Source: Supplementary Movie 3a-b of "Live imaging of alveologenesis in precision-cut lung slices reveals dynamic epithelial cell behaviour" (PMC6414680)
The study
The authors cut 300 µm slices from agarose-inflated lungs of C57BL/6 mice, keep them alive in culture and film them by time-lapse widefield microscopy, to study how alveoli, the gas-exchanging airspaces, form after birth.

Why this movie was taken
It is part of a comparison of epithelial cells in slices from mice of different ages. Two untreated slices are shown side by side: A (left), postnatal day 3 (P3); B (right), postnatal day 7 (P7). Green is a FITC-conjugated antibody to EpCAM, a surface antigen on epithelial cell membranes; other cell types are not labelled in this view. The letter 'a' marks alveolar airspaces. According to the methods, movies show the best-focused single plane of a deconvolved z-stack, so cells may also move in or out of focus. Printed on the frames: duration 8 h, one image every 15 min, played at 10 frames per second. Scale bars 50 µm.

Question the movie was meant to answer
Do the labelled epithelial cells move over 8 h, how far, and does this differ between P3 and P7?

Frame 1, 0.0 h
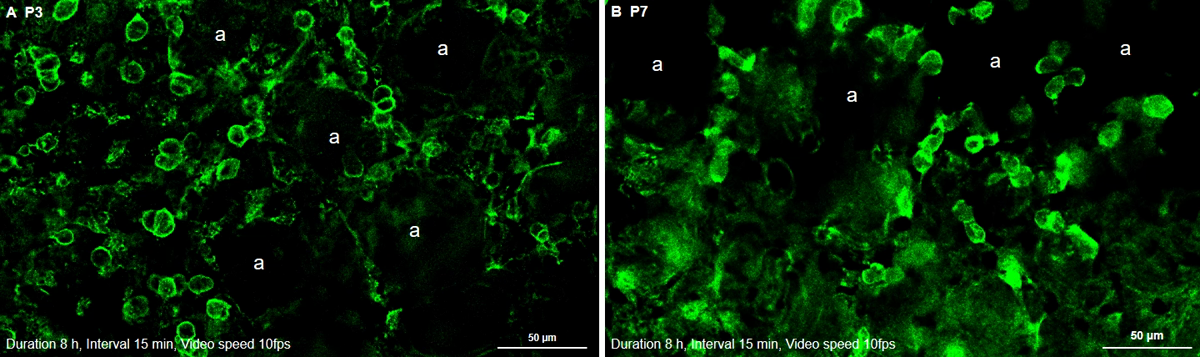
These slices capture the distal mouse lung during alveologenesis, when simple airspaces become many smaller alveoli. In the classical view, ridges called septa grow inward and divide the airspaces; volumetric live imaging instead favours epithelium ballooning outward through contracting mesenchymal rings (PMC11949025). The epithelium contains thin, spread type I cells for gas exchange and compact type II cells, which secrete surfactant and act as progenitors. Beneath it lie unlabelled fibroblasts, myofibroblasts and capillaries. EpCAM was named as an adhesion molecule but may act mainly by restraining myosin contractility (PMC7563481); here the antibody simply marks epithelial surfaces. The experiment asks whether these cells hold their place in the wall or migrate, and whether this changes between P3 and P7.

At P3, many epithelial cells are rounded, with EpCAM ringing a dark interior about 10 µm across, singly or in small clusters between and beside airspaces. Their compact shape suggests type II cells, though EpCAM alone cannot prove it. Finer lines and puncta probably belong to thinner epithelium cut edge-on or to membrane fragments. At P7, compact cells sit singly or in short chains along airspace edges, while the close-up shows broad, hazy EpCAM signal: perhaps flattened epithelium seen face-on, but out-of-focus tissue could look similar. Motility cannot yet be judged; this frame sets the starting positions.

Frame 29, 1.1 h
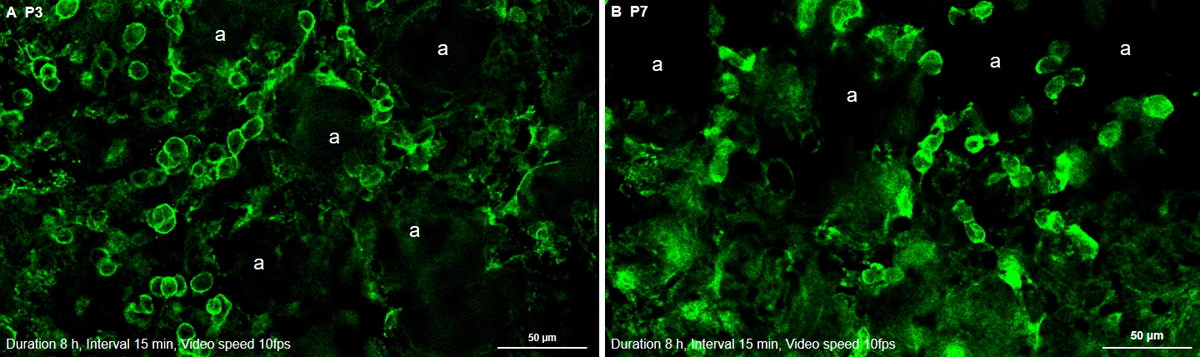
At P3 the epithelial cells beside the central airspace are changing shape and contacts more than they are travelling. In the wall, the lower cell of a touching pair draws out from round to teardrop-shaped, and its tapered end meets the neighbour below by about 0.7 to 0.8 h; the contact persists, so separate cells now read as a chain. Their centres shift by only a few micrometres. An actin-driven protrusion followed by adhesion could do this, as could pulling by the unlabelled septum beneath; EpCAM cannot separate these.

Left of the chain, a compact cluster also consolidates: a lobe that bulges from its side at 0.0 h is drawn into a rounder common outline by 1.1 h, while its internal borders change. The cells are probably tightening around one another, although a tilting cluster would look similar. Additional EpCAM rings appear beside the chain and in the lower cluster, mostly from about 0.5 h. Several sharpen together, so they more likely entered the focal plane than crawled in or divided, and part of the apparent chain assembly may have the same cause.

P7 repeats a single image throughout, down to the finest grain, while P3 advances image by image. P7 therefore says nothing yet about motility, and the ages cannot be compared.

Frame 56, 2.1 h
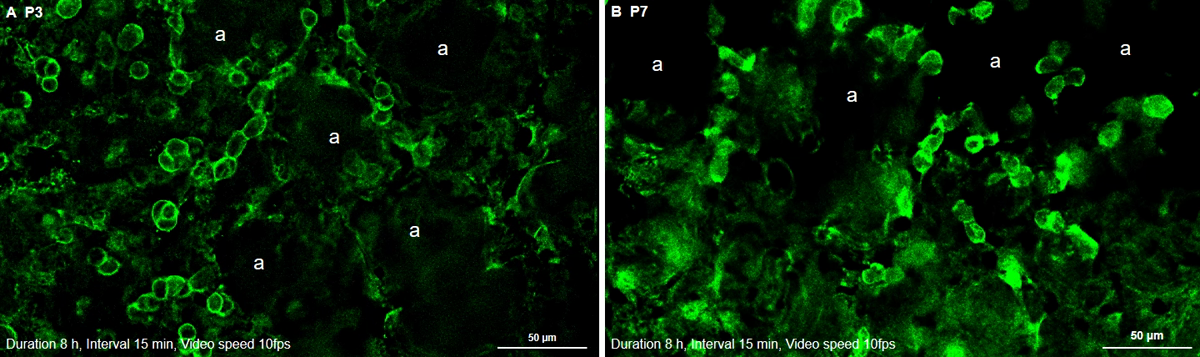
At P3, the epithelial cells keep linking up along the wall, mostly by changing shape rather than by migrating. Above the chain beside the central airspace, a rounded cell lengthens toward the oval cell below and bridges the gap by about 1.6 h. The contact lasts to 2.1 h, while both cell bodies shift only about 2 µm. The earlier contact lower in the chain also persists, which favours real contact over a passing focus change. Protrusion followed by cadherin-based adhesion is a plausible mechanism, though the wall beneath could be drawing the cells together.

In the lower cluster, a cell that stood apart joins its neighbours by about 1.4 to 1.6 h, and the group becomes a more continuous row. Farther from the airspace, a stack of cells becomes a large ring about 14 µm wide that encloses a smaller ring, with a round companion about 9 µm wide attached. The group may be hollowing around a new cavity, but overlapping cells seen in one plane could give the same nested rings. Other nearby rings shrink or fade, so focus drift may contribute. The trio across the central airspace keeps its arrangement, so remodelling is local.

P7 still repeats its single image, so it offers no comparison.

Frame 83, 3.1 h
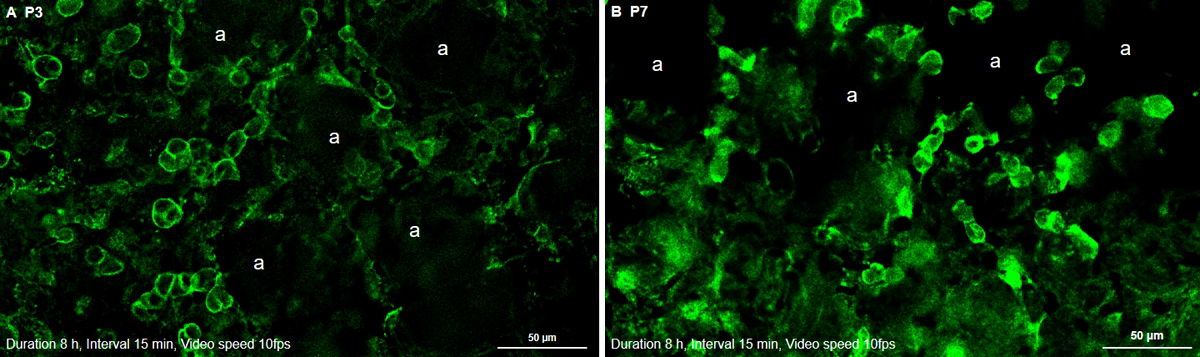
At P3, the epithelial cells are now rearranging within their clusters while most clusters stay almost in place. In the compact group left of the chain, about 16 µm across, a small inner profile gives way by about 2.5 h to a three-way partition, and the whole pattern turns clockwise by roughly 20 degrees inside a steadily round outline. Cells circling together while keeping adhesion would explain this; epithelial clusters elsewhere can rotate spontaneously (PMC9943890). Some tumbling through the focal plane could add to it. The pair above barely turns.

Two other groups change more strongly. A solitary rounded cell lengthens from about 18 to 22 µm, advancing one end over a hazy neighbour while the opposite end stays put: probably spreading, unless the two cells merely overlap in this plane. In the nested group, the outer ring becomes more plainly hollow, and at 3.0 h its round companion loses its sharp outline within one image and becomes faint and folded. It may have collapsed or burst, or dropped out of focus.

In the lower row, extra borders divide a broad profile from about 2.4 h. No mitotic rounding precedes this, so overlapping neighbours coming into view seem likelier than division. P7 is still a repeated image.

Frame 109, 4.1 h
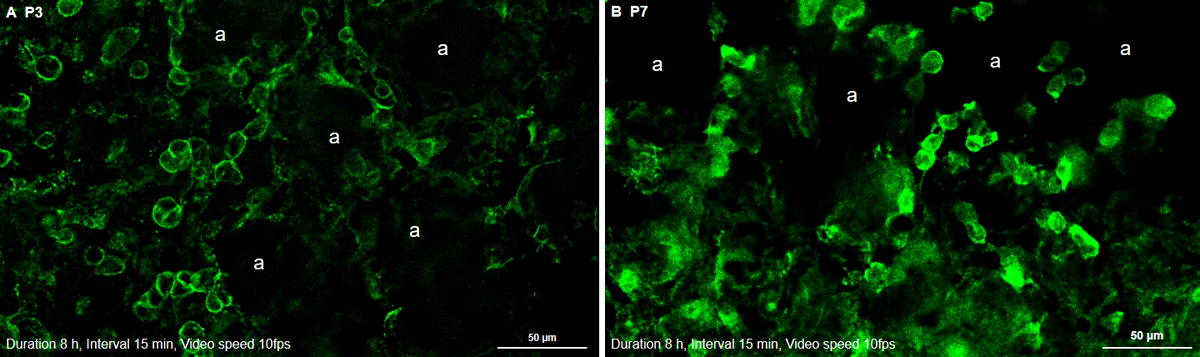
At P3, one epithelial cell extends strongly while most clusters keep their places in the wall. The solitary cell that was spreading over its neighbour reaches about 28 µm by 3.7 h, and its leading end advances about 7 µm while the other end holds. Such one-ended lengthening is what a compact cell would do if it began to flatten, though that fate is a guess. The partitioned cluster left of the chain turns a further 8 degrees or so clockwise and keeps its rounded outline. The chain beside the central airspace keeps its links, and the lower row stays tightly packed. The last new P3 image comes at 3.7 h; thereafter the panel is held. It has dimmed gradually, as bleaching or antibody internalisation could cause.

At P7, new images begin at 4.0 h, just after P3 stops, so the panels play in turn and P7's stillness was a held picture. In the first two 15-min steps the cells change about as much from image to image as P3's did. The trio by the upper airspaces dims, the ring-shaped cell's dark interior narrows, and new profiles appear beneath existing cells. Most centres barely move, so shape change and a shifting optical section are both likelier than coordinated migration.

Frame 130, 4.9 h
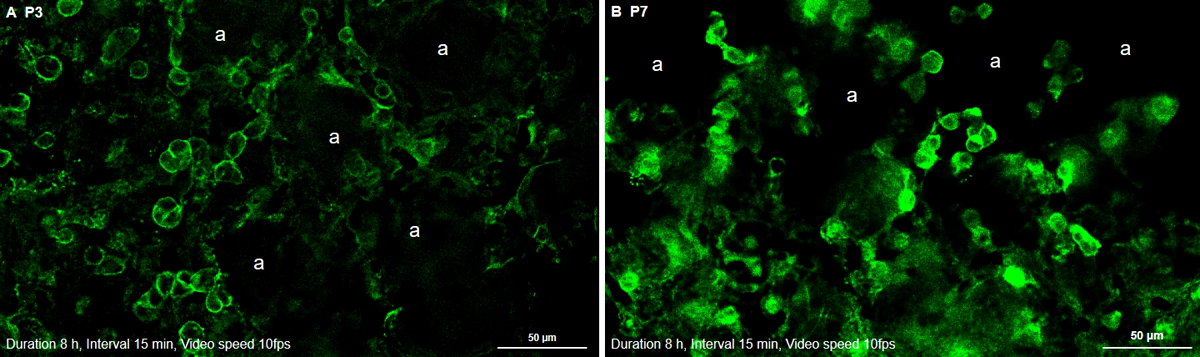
At P7, the epithelial cells now remodel much as the P3 cells did, while the row they form along the septal wall stays in place. At the top of that row, a wedge-shaped cell becomes narrower and oval, shifting only about 2 µm. A thin process links it to a compact cell above by 4.6 h, and the link persists. This gradual bridging fits protrusion followed by adhesion, although the upper cell also sharpens as if entering focus. In the central arc, angular profiles become rounder rings, perhaps through cortical tension, as cells under stress round up, or because the optical section changes. The ring that appears beside the septum at 4.9 h has no visible approach path, so it probably entered the focal plane.

P3 is held on its last image, so any age comparison must set P3's earlier sequence against this one. At 15 min per image, this interval represents about 1.75 h of P7 culture.

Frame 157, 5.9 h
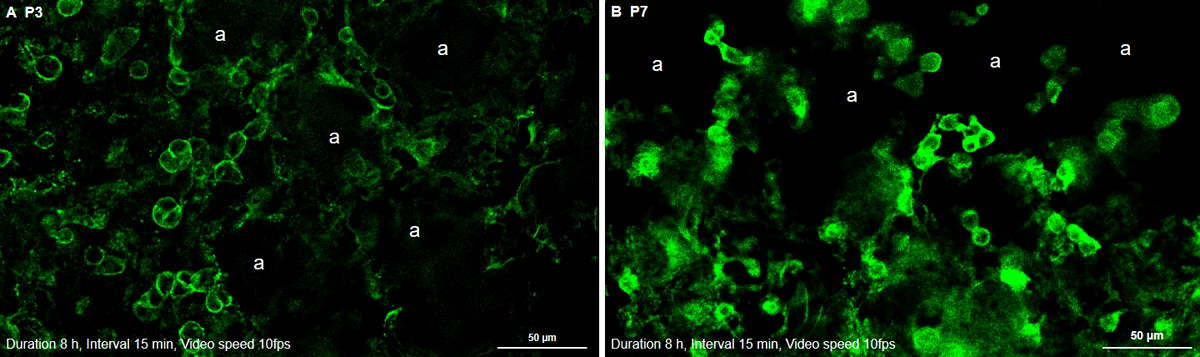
At P7, the epithelial cells around the central airspace are drawing into a more continuous group, mainly by reaching toward neighbours rather than leaving their places. The lower-left cell of the arc sends out a pointed process toward the rounded cell beside it by about 5.3 h, and this thin extension persists. Across the top, a round cell lengthens and bridges toward the right-hand cluster by 5.8 h, while that cluster compacts and its upper cap reshapes. Most cell centres shift only a few micrometres. Actin-based protrusion followed by adhesion and cortical tension could produce this sequence, though traction from the unlabelled wall could help.

Below, the lower cell of a pair loses its tapered link to the adjacent tissue and becomes a round ring while remaining joined to its partner. It may have retracted the process, but the ring sharpens, so a shift in focal plane could also hide the link.

P3 remains unchanged, consistent with a held image, so it offers no simultaneous comparison.

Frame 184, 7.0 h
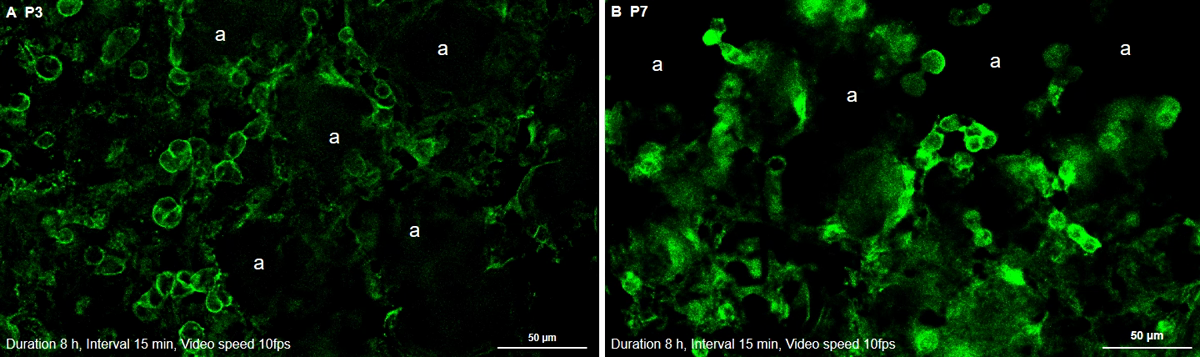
At P7, the epithelial cells keep changing shape and tightening their contacts while their groups stay in place. Beside the central airspace, the right-hand cells of the arc pack closer together, and the arc keeps its link to the septal wall. Above, the wedge-shaped neighbour of a round cell rounds up gradually, with the two still touching. To the lower right, an angular group resolves into a short chain of rounder cells. Cortical actomyosin tension with adhesion maintained probably explains this, and most centres move only a few micrometres.

Other changes look more like depth. A ring sharpens in place on top of a stalk-like strip of epithelium, with no approach path. At 6.8 h, within one image, the compact cell at the base of the arc gives way to a long band along the airspace edge, and a bright patch beside the septal row lengthens into a crescent, while the row dims. A cell could flatten along its wall, but such abrupt changes in separate places at once fit thin, curved epithelium entering focus better. The ring that I said might have retracted its process now fills in and blurs, which favours the focal explanation. P3 is still held.

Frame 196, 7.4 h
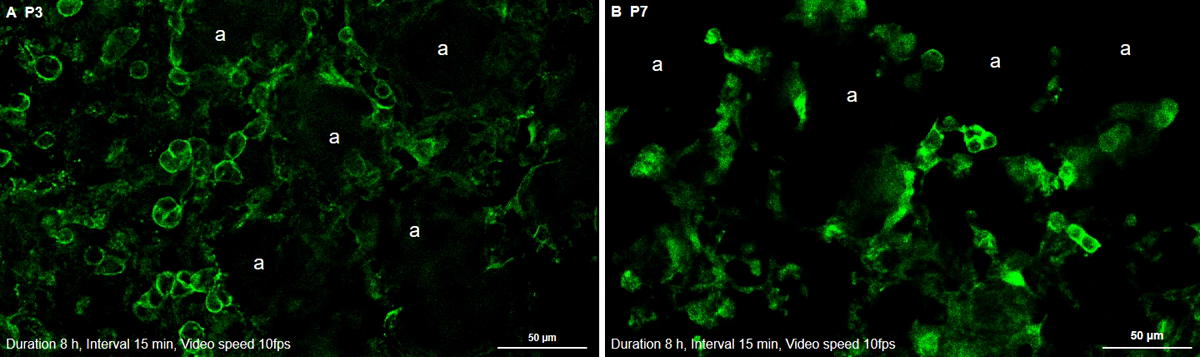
At P7, the epithelial groups around the central airspace hold together while one cell beneath them changes abruptly. In the pair below that airspace, the lower, round cell becomes spindle-shaped by 7.1 h, within one image: its clear interior is replaced by bright folds, and it tapers toward its partner and toward the bright epithelium below, keeping both links to 7.4 h. It could be extending adhesive processes or collapsing, as a dying cell might. Its partner fades to a small ring over the same period, so the pair may instead be tilting through the focal plane. The quick return of the lower link makes my earlier suggestion of retraction still less likely.

The three cells at the right end of the arc keep their shared junctions, and the short chain to the lower right now shows clear paired compartments, with little displacement. At the end, hazy signal falls across the whole panel by more than half, while the brightest cells lose only about a fifth. EpCAM loss or bleaching should weaken both in proportion, so a change of focus, background or display contrast fits better, and the dimming is no evidence that cells have left. P3 is still held.

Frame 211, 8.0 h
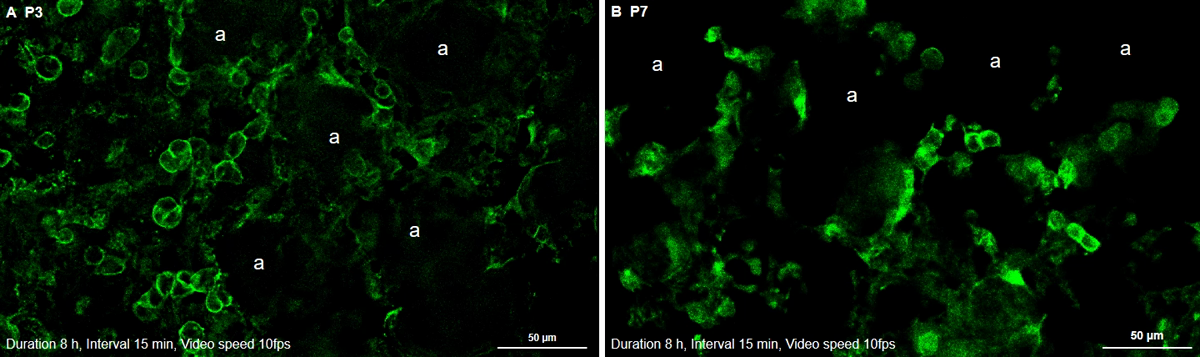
At P7, the epithelial trio at the right end of the arc reorganises once more. By 7.5 h two cells lie side by side across a shared border, with the right-hand one broader, while the third shrinks to a small cap above them and the thin bridge to the small round cell on the left is reduced to a short, pointed process. The cells could be exchanging neighbours through actomyosin-driven contact remodelling, but a change this abrupt could equally come from the cluster tilting, with the upper cell leaving focus. The spindle-shaped cell below keeps its links.

From 7.5 to 8.0 h neither panel changes, so P7 is now held on its last image. Each panel has shown 33 images, or 8 h, in turn, so my label times understate real durations about 2.2-fold.

Overall, epithelial cells at both ages mostly changed shape and contacts. Regions that could be followed moved a median of 1.7 µm at P3 and 1.9 µm at P7 over 8 h, with a few reaching 5 to 7 µm; the clear exception was the P3 cell that extended one end to about 28 µm. I saw no long-range migration of whole cells, and one slice per age, with many P7 cells untrackable, shows no convincing difference.

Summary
While the young lung's airspaces multiply, the epithelium lining them must keep its adhesion as the wall changes shape. In these slices, EpCAM-labelled cells, many compact enough to be probable type II cells, changed shape and contacts within largely stable groups. The panels play in turn: P3 from 0.0 to 3.7 h and P7 from 4.0 to 7.5 h, each covering 8 h of culture, so real intervals are about 2.2 times these label times. At P3, cells beside the central airspace tapered toward neighbours and joined into a chain by 1.6 h; a nearby cluster rounded up, then turned clockwise by about 35 degrees from 1.5 h; a stacked group became a hollow ring; and one cell lengthened from about 15 to 28 µm. At P7, cells linked into an arc by 5.9 h and packed closer by 7.0 h; at 7.5 h its right-hand end was reduced mainly to a pair, with its bridge to the left lost. Contacts may therefore be reversible, or part of the arc left focus. Protrusion, adhesion and actomyosin tension probably drive these changes, but none was labelled.

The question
Partly. The epithelial cells move locally at both ages. Trackable regions shifted a median of 1.7 µm at P3 and 1.9 µm at P7 over 8 h, and a few moved 5 to 7 µm, while processes and shared borders changed more (compare 0.0, 2.1 and 3.7 h for P3, and 4.1, 5.9 and 7.5 h for P7). In a related study, P3 epithelial cells averaged 2.5 µm over 13 h, many of them moving under 2 µm (PMC7658195). I saw no long-range migration of whole cells, but cells that appear or vanish in a single plane could have travelled in depth. The movie does not resolve an age difference: there is one slice per age, and at least a third of P7 regions could not be followed.

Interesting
1. One P3 cell nearly doubled its length by advancing one end over a neighbour (mostly 2.1 to 3.7 h), while the chain formed along the wall by 1.6 h. The long cell may be spreading toward a type I shape, or two cells may overlap; confidence is moderate for lengthening, low for fate. Full z-stacks with a mosaic membrane reporter and type I and II markers, with and without myosin inhibition, would test this.

2. A P3 cluster turned inside a nearly fixed outline (1.5 to 3.7 h), moving about 5 µm overall. Collective rotation of adhering cells is likely, as in other epithelial clusters (PMC9943890); confidence is moderate, because tumbling in depth or neighbour exchange could contribute. Nuclear and membrane labels followed in 3D, with E-cadherin or actin perturbation, would separate these.

3. P3 cells formed a hollow ring whose companion collapsed or left focus at 3.0 h, and several P7 cells rounded up or folded. Hollowing could open a small cavity, but rounding could also mean stress or death in culture; confidence is low. Viability dyes and z-stacks through the same cells would test this. The late P7 dimming took haze far more than bright cells, so it is most likely focus, background or display contrast, not EpCAM loss.

